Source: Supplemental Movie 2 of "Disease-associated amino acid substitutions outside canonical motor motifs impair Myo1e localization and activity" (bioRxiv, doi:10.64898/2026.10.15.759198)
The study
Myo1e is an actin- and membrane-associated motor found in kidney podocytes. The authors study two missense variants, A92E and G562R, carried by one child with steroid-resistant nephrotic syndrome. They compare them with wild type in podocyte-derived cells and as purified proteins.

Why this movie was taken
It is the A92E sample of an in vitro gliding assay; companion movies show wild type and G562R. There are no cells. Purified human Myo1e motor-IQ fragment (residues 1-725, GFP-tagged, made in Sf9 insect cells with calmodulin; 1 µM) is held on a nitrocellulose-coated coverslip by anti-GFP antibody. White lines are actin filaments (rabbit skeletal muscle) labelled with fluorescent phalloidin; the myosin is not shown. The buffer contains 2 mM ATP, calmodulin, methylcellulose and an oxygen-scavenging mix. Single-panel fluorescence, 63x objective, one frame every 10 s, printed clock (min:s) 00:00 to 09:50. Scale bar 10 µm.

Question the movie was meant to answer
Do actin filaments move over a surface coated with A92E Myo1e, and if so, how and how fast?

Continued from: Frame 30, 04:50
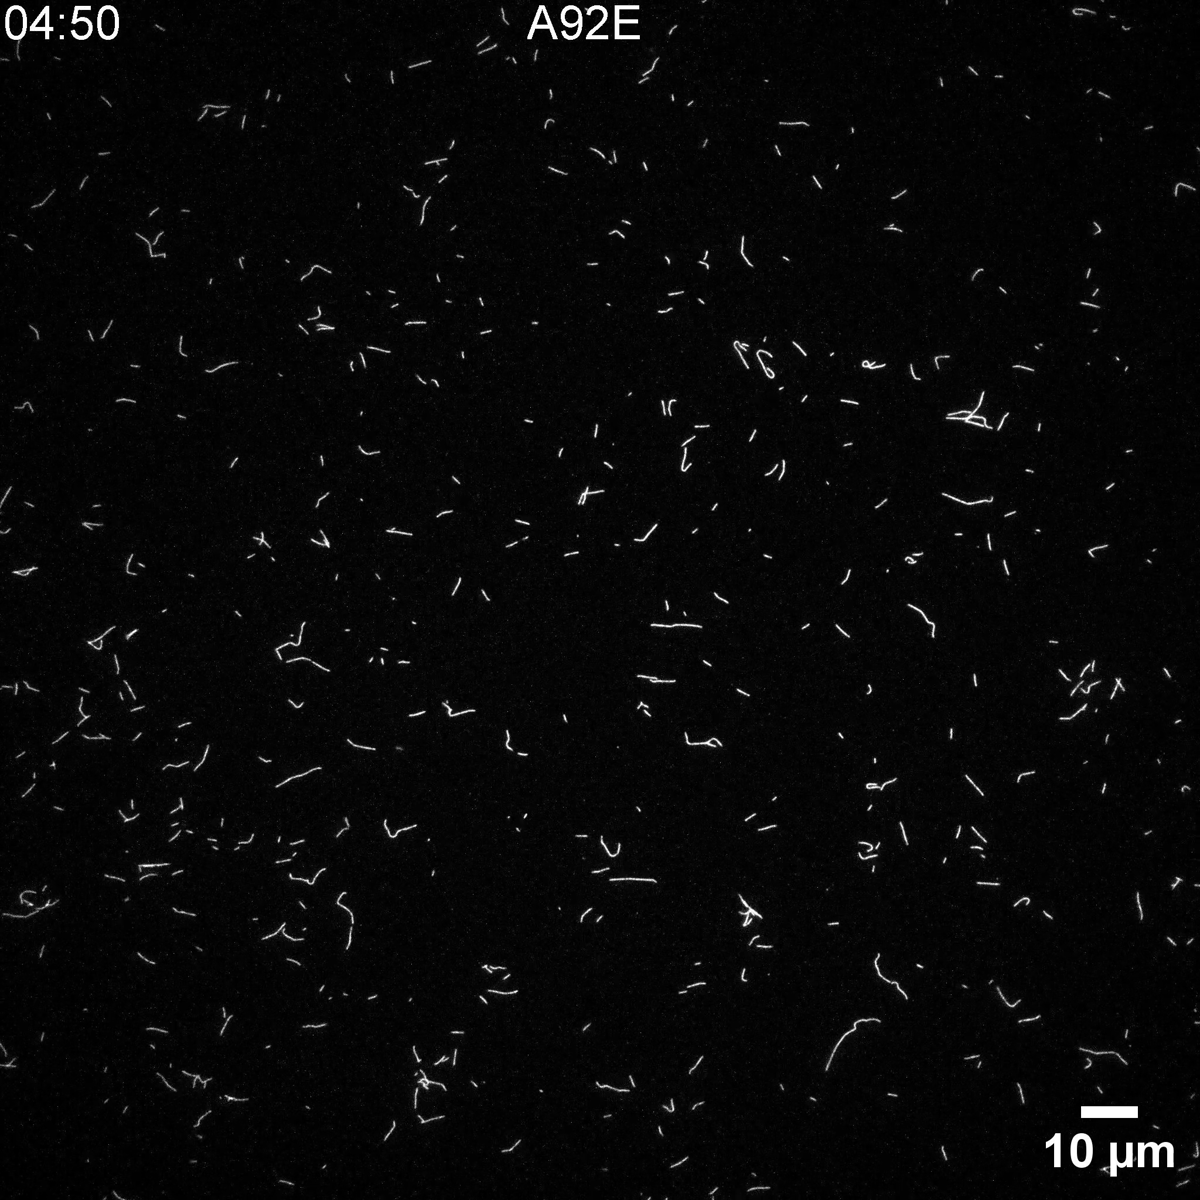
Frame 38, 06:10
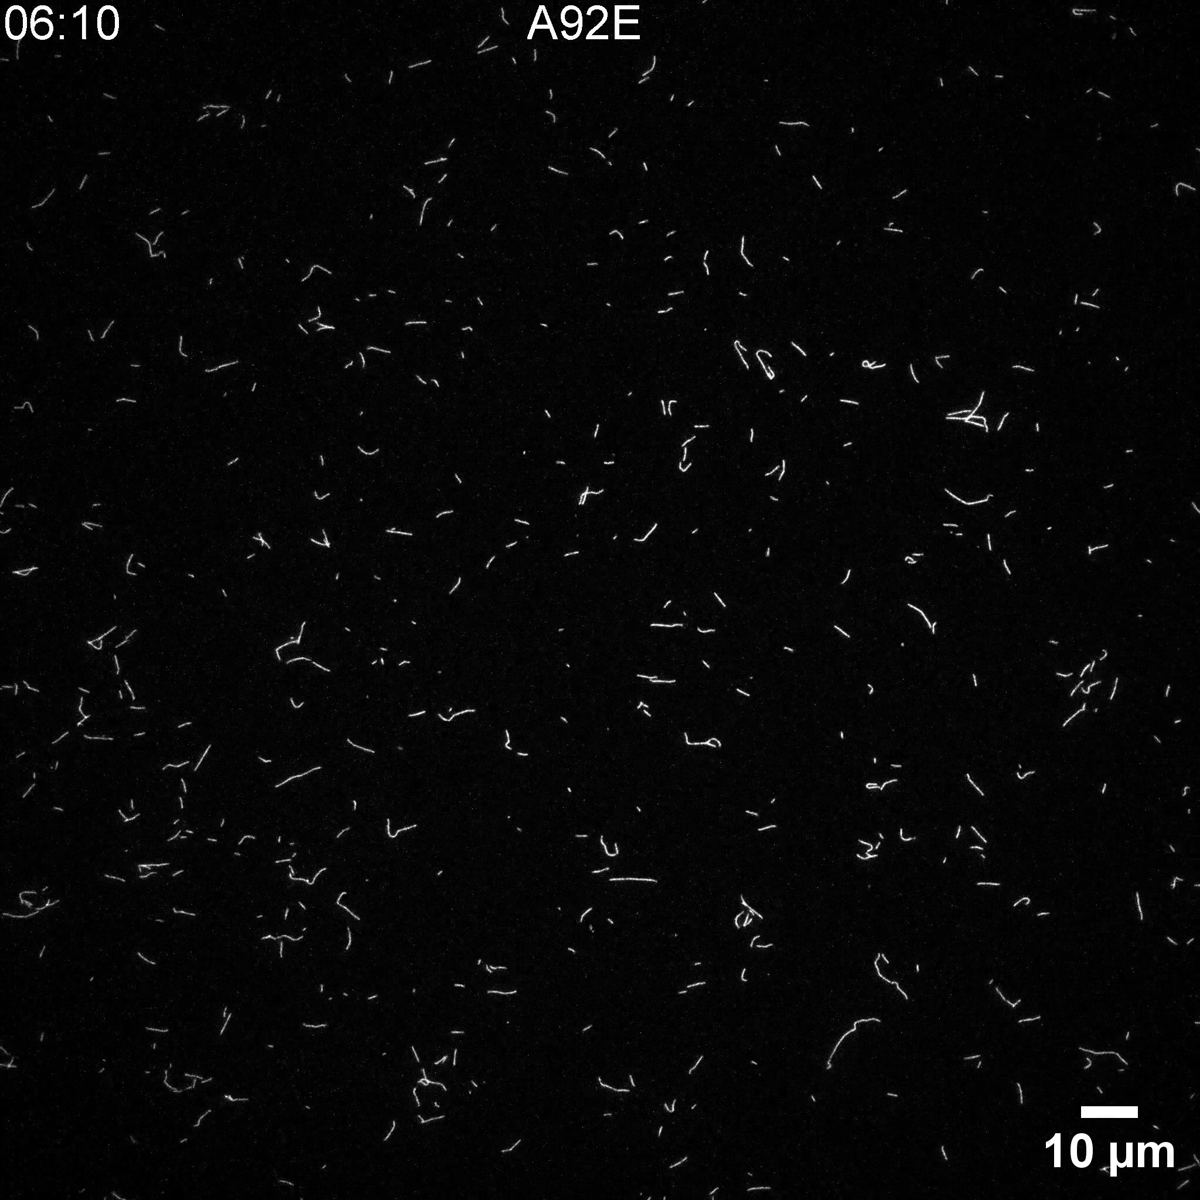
A92E Myo1e still holds most actin, and one of the long reference filaments has now broken in place. The straight mid-field filament, about 9 µm long, thins at one point at 05:50 and is in two by 06:00. Its longer part, about 5 µm, keeps its place. The other, about 3 µm, is displaced by about 1 µm at 06:00 and over 2 µm by 06:10. Losing its connection to a held segment probably let it move, by gliding or by diffusion.

Another piece of nearly 3 µm moves about 6 µm with a steady heading, halts from 05:10 to 05:50, then travels another 6 µm in the same general direction by 06:10. Resuming the heading after a 40 s stop suits a motor-driven filament that was briefly caught. Its fastest steps, near 0.4 µm/s, exceed the usual wild-type speed, so diffusion probably adds to the motion.

The lower straight filament and the long arc stay within about half a micrometre apart from a small curl at one tip of the arc, limiting net sliding to about 6 nm/s. Elsewhere, an S-shaped strand divides, a hooked filament folds into a V by 05:20 and stays bent, and a straight filament of about 4 µm becomes bent by 05:50. New bends could come from strokes against holding heads or from thermal bending followed by capture.

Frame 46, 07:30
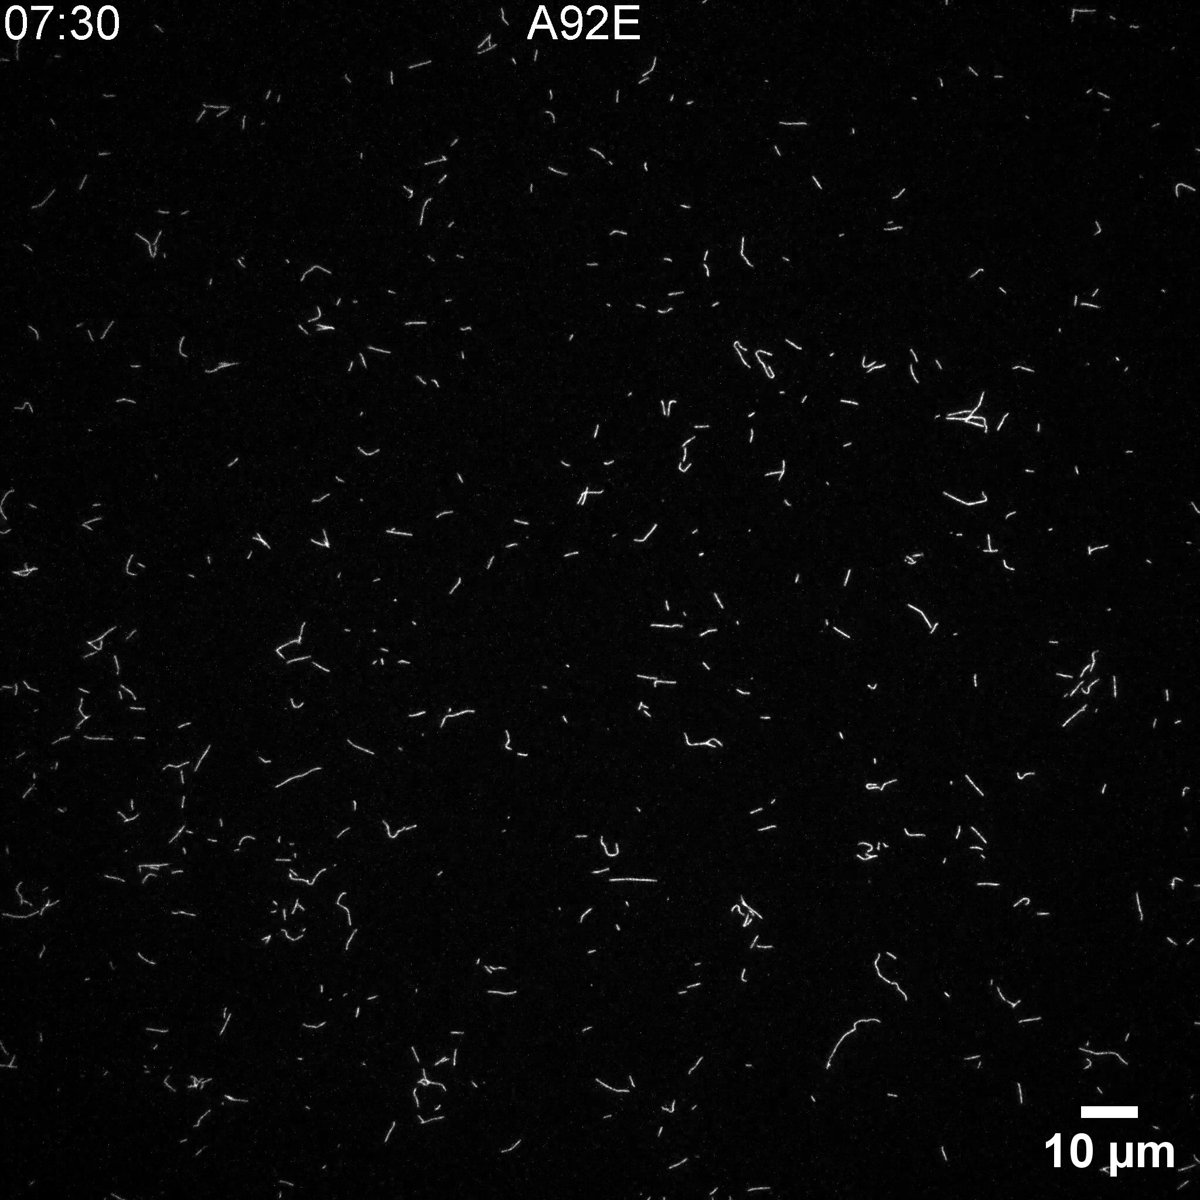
A92E Myo1e still tethers its long filaments, while a travelling piece is caught again. The nearly 3 µm fragment that was moving at 06:10 advances about 7 µm in the next 20 s and then stops beside another filament at about 06:40. Runs that end in a halt fit a surface where working and holding attachments are mixed. The piece shed by the mid-field filament turns a little but stays where it settled, so a free end and short length do not guarantee movement.

The lower straight filament and the long arc keep their places to within about half a micrometre over 80 s, so their net sliding is again below about 6 nm/s.

Other changes release curvature. A compact loop opens by 06:50 and ends as a V-shaped group of strands. A sharply bent filament nearby parts at its apex by 06:50, and one arm moves off and settles against a neighbouring strand by 07:20. A shallow V straightens, apparently shedding a short piece. Breakage at bends needs only stored strain and photodamage. Two adjacent hairpins largely keep their shape. Holding such bends takes only a fraction of a piconewton, so attached heads suffice without stroking.

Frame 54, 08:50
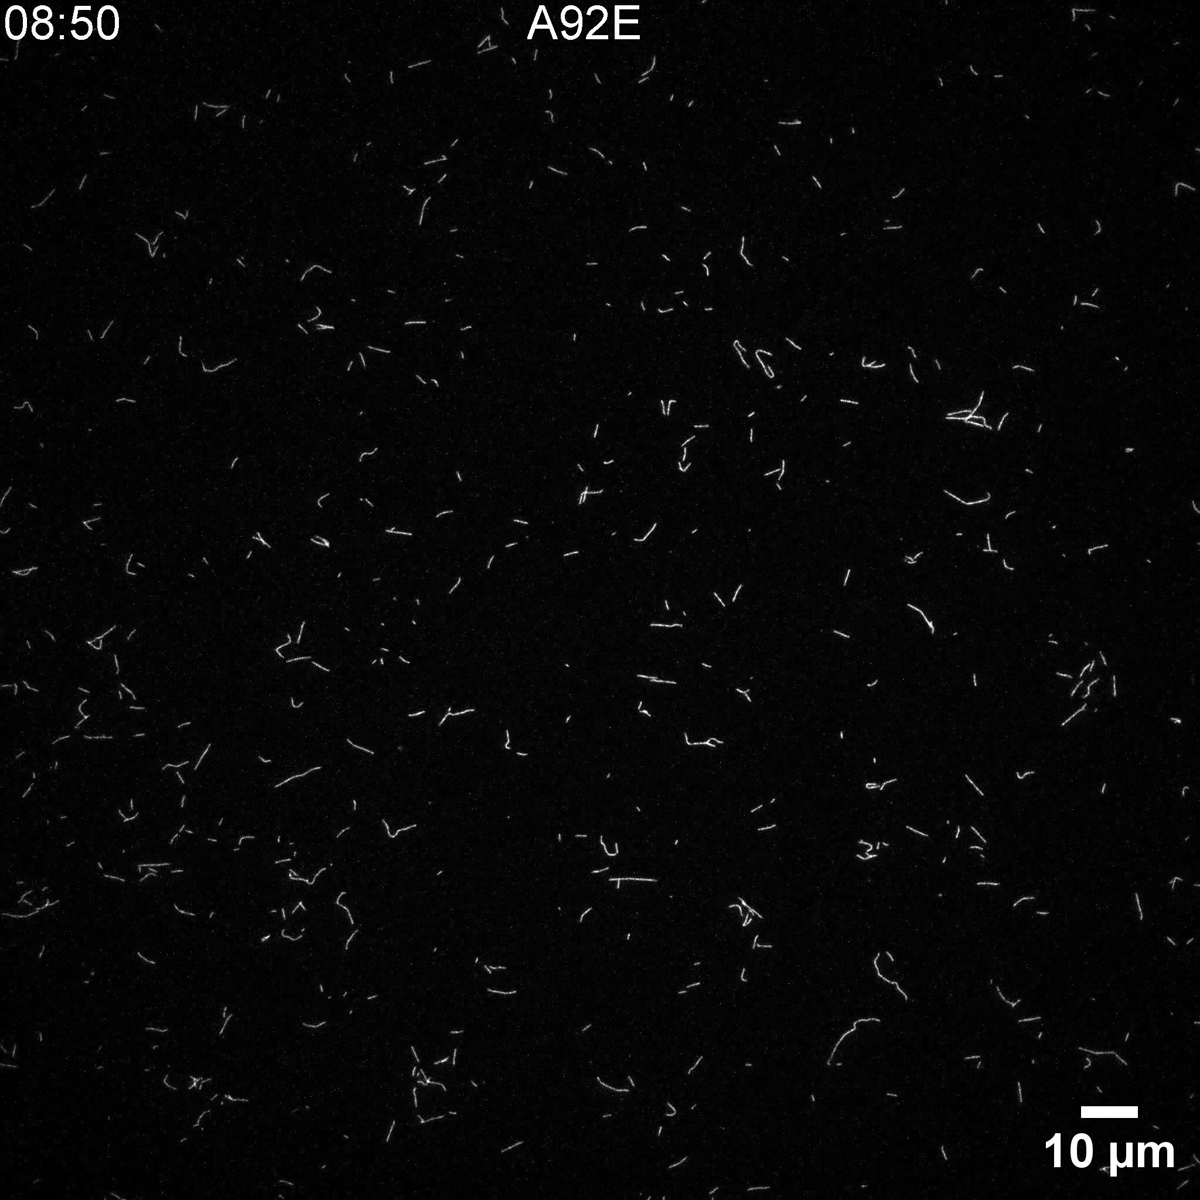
A92E Myo1e still holds its long filaments, but two shorter ones make clear directed runs. The piece that broke from the straight mid-field filament, about 3.5 µm long, has sat still for well over a minute. From 08:10 it sets off along its own axis, curves with its leading end in front, and covers about 8 µm in 40 s, coming to lie as a V beside a neighbour. At about 0.2 µm/s it matches the wild-type companion. A fragment under 2 µm, near the branched assembly, travels about 14 µm between 07:40 and 08:40 before reaching the assembly. Motion led by the same end over successive steps makes gliding the likeliest reading, although diffusion may contribute for the shorter fragment.

The onset after a long pause suggests that a holding head let go and working heads then moved the filament. The lower straight filament and the long arc keep their places to within roughly half a micrometre over 80 s, limiting their net sliding to about 6 nm/s. The two adjacent hairpins persist, so many attachments outlast the interval.

Elsewhere, a small hook straightens, one end of a nearly straight strand folds up into a shallow V, and a curved strand in the large cluster breaks up. Bends still form and relax, as expected when holding points turn over.

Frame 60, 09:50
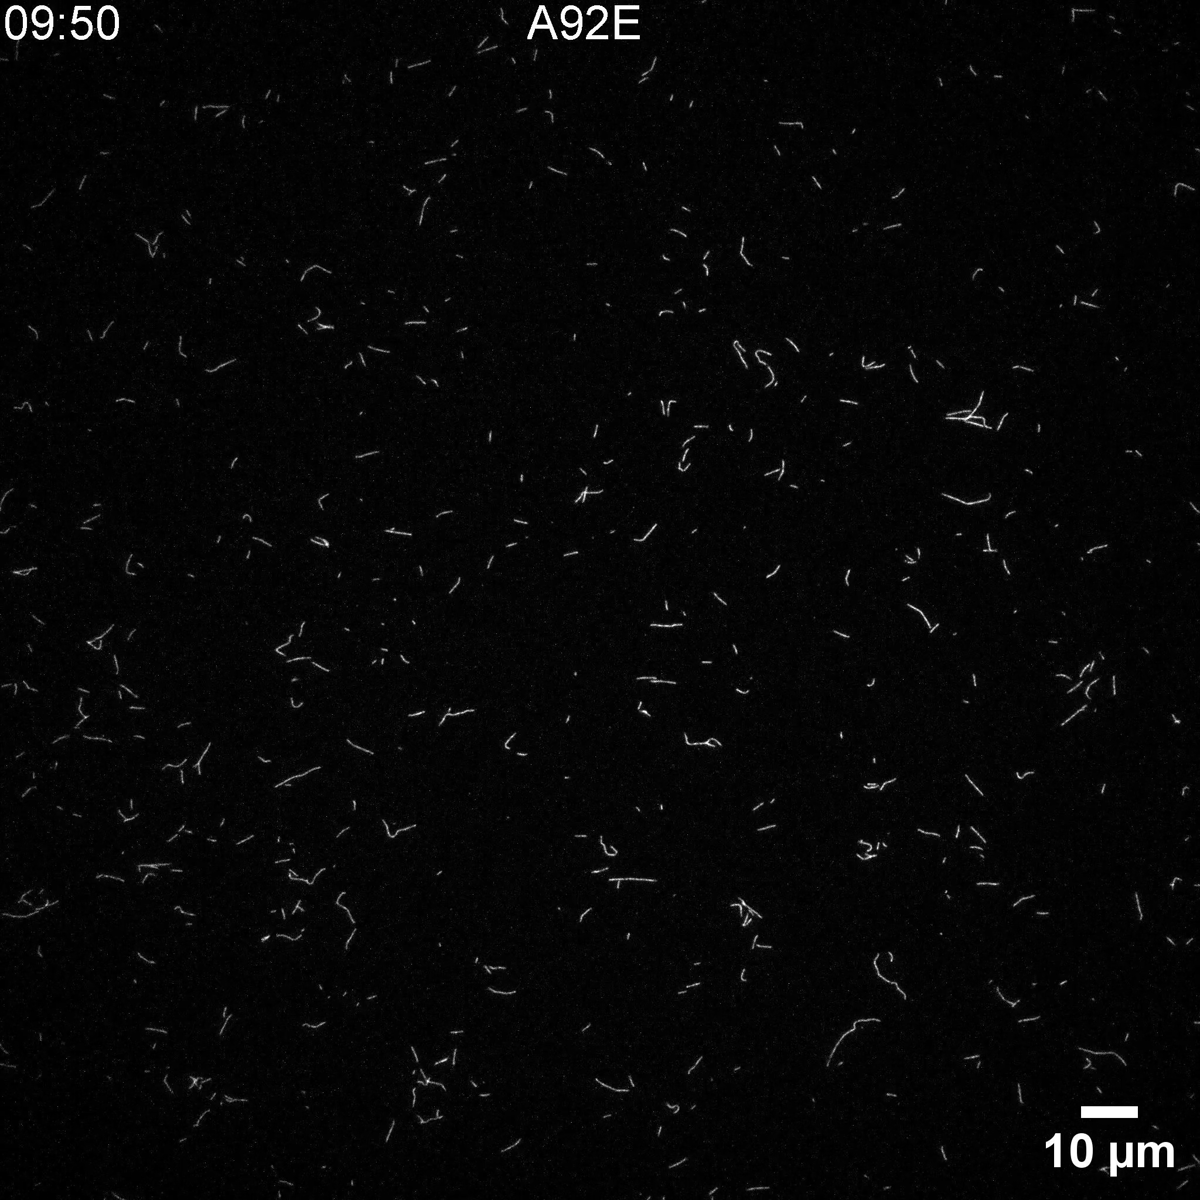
A92E Myo1e ends the recording holding most of the actin while a few short filaments still glide. The piece of about 3.5 µm that formed one arm of the V leaves it and continues another 6 µm by 09:20, in the same general direction as its earlier run, then stops to the end. Together the two runs carry it about 13 µm from where it sat, at a wild-type-like pace. Stop-and-go movement with a kept heading suits a filament that A92E heads drive and then catch.

The lower straight filament and the long arc keep their places within about half a micrometre over 60 s, limiting their net sliding to roughly 8 nm/s. One of the two adjacent hairpins finally lets go: it starts to unfold by 09:10 and is an open, S-shaped strand by 09:20, while its neighbour stays folded. Even long-lived attachments therefore turn over, but stored bending energy could drive this opening. A small wavy strand nearby also straightens.

The movie thus shows strong tethering of nearly all longer filaments and brief gliding of a few short ones. The wild-type companion moves most filaments of every length, so the assay supports transport. A92E impairs it without abolishing it; slow detachment or a mixture of working and inactive heads could do this.

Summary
In this assay, anchored Myo1e heads bind actin and use ATP to stroke. Repeated strokes and timely release should slide each filament with its pointed end leading. The A92E motors hold most filaments instead. From 00:00 to 09:50, the lower straight filament and the long arc keep nearly the same positions, and other long filaments buckle, fold or break rather than slide away.

The held actin is nevertheless worked on. In the first 80 s filaments become wavy, fold, curl or break, and a 4 µm filament creeps lengthwise. Pieces that come free sometimes glide: one runs between 02:00 and 03:10, another between 02:20 and 05:00, and a third stops and restarts between 04:00 and 06:40. The straight mid-field filament breaks by 06:00; its shorter piece waits, then glides about 13 µm between 08:10 and 09:20. A small ring unfolds between 02:20 and 03:30, and one of two long-lived hairpins opens between 09:10 and 09:20, so holding points do let go. A92E therefore binds and releases actin, and some heads probably stroke productively, but holding attachments stop nearly all long filaments.

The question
Most filaments do not glide on A92E, but a few short ones do, in bursts of about 0.2 µm/s. The lower straight filament and the long arc stay within about half a micrometre from 01:20 to 09:50, a net speed of about 1 nm/s or less. Over any minute, only about 2% of filaments longer than 3.5 µm and 5% of those between 2 and 3.5 µm move more than 2 µm, against roughly 65% on wild type and none on G562R. Among shorter fragments the share is about 15%, some of it probably diffusion. The frames from 02:00 to 03:10 and from 08:10 to 09:20 show gliding best.

The movie answers clearly that A92E transports actin poorly, and that its defect is mainly in how many filaments move and for how long rather than in the speed of those that do. It does not say why. Slowly detaching heads or a fraction of inactive ones could hold filaments, and inactive heads are known to lower the moving fraction [PMC6494787].

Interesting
1. Moving filaments reach about the wild-type speed of 0.2 µm/s. If every A92E head detached slowly, they should be slow too, so the surface may mix working and holding heads. A very small share of a non-motile, strongly binding myosin makes movement intermittent without slowing it [PMC5524339]. Gliding is likely; the mixture is a guess. Remove ATP-insensitive heads or add blocking actin and see whether the moving fraction rises, and mix A92E with wild type in known ratios.

2. Rearrangement slows. The share of short fragments that move more than 2 µm in a minute falls from about 22% in the first two minutes to 8% late on. The share of moving filaments also falls on wild type, though proportionally less, so general rundown probably contributes along with capture of loose pieces. I am confident of the slowing, not its cause. Start imaging late, or add fresh buffer midway.

3. Filaments on A92E buckle and break far more than on G562R, although both fade by about half. Photodamage alone is therefore an unlikely explanation, and strokes against holding heads are the better one. My confidence is moderate, because the G562R surface carries fewer filaments and may grip them differently. Repeat A92E without ATP at the same light dose, with faster imaging and polarity-marked actin.

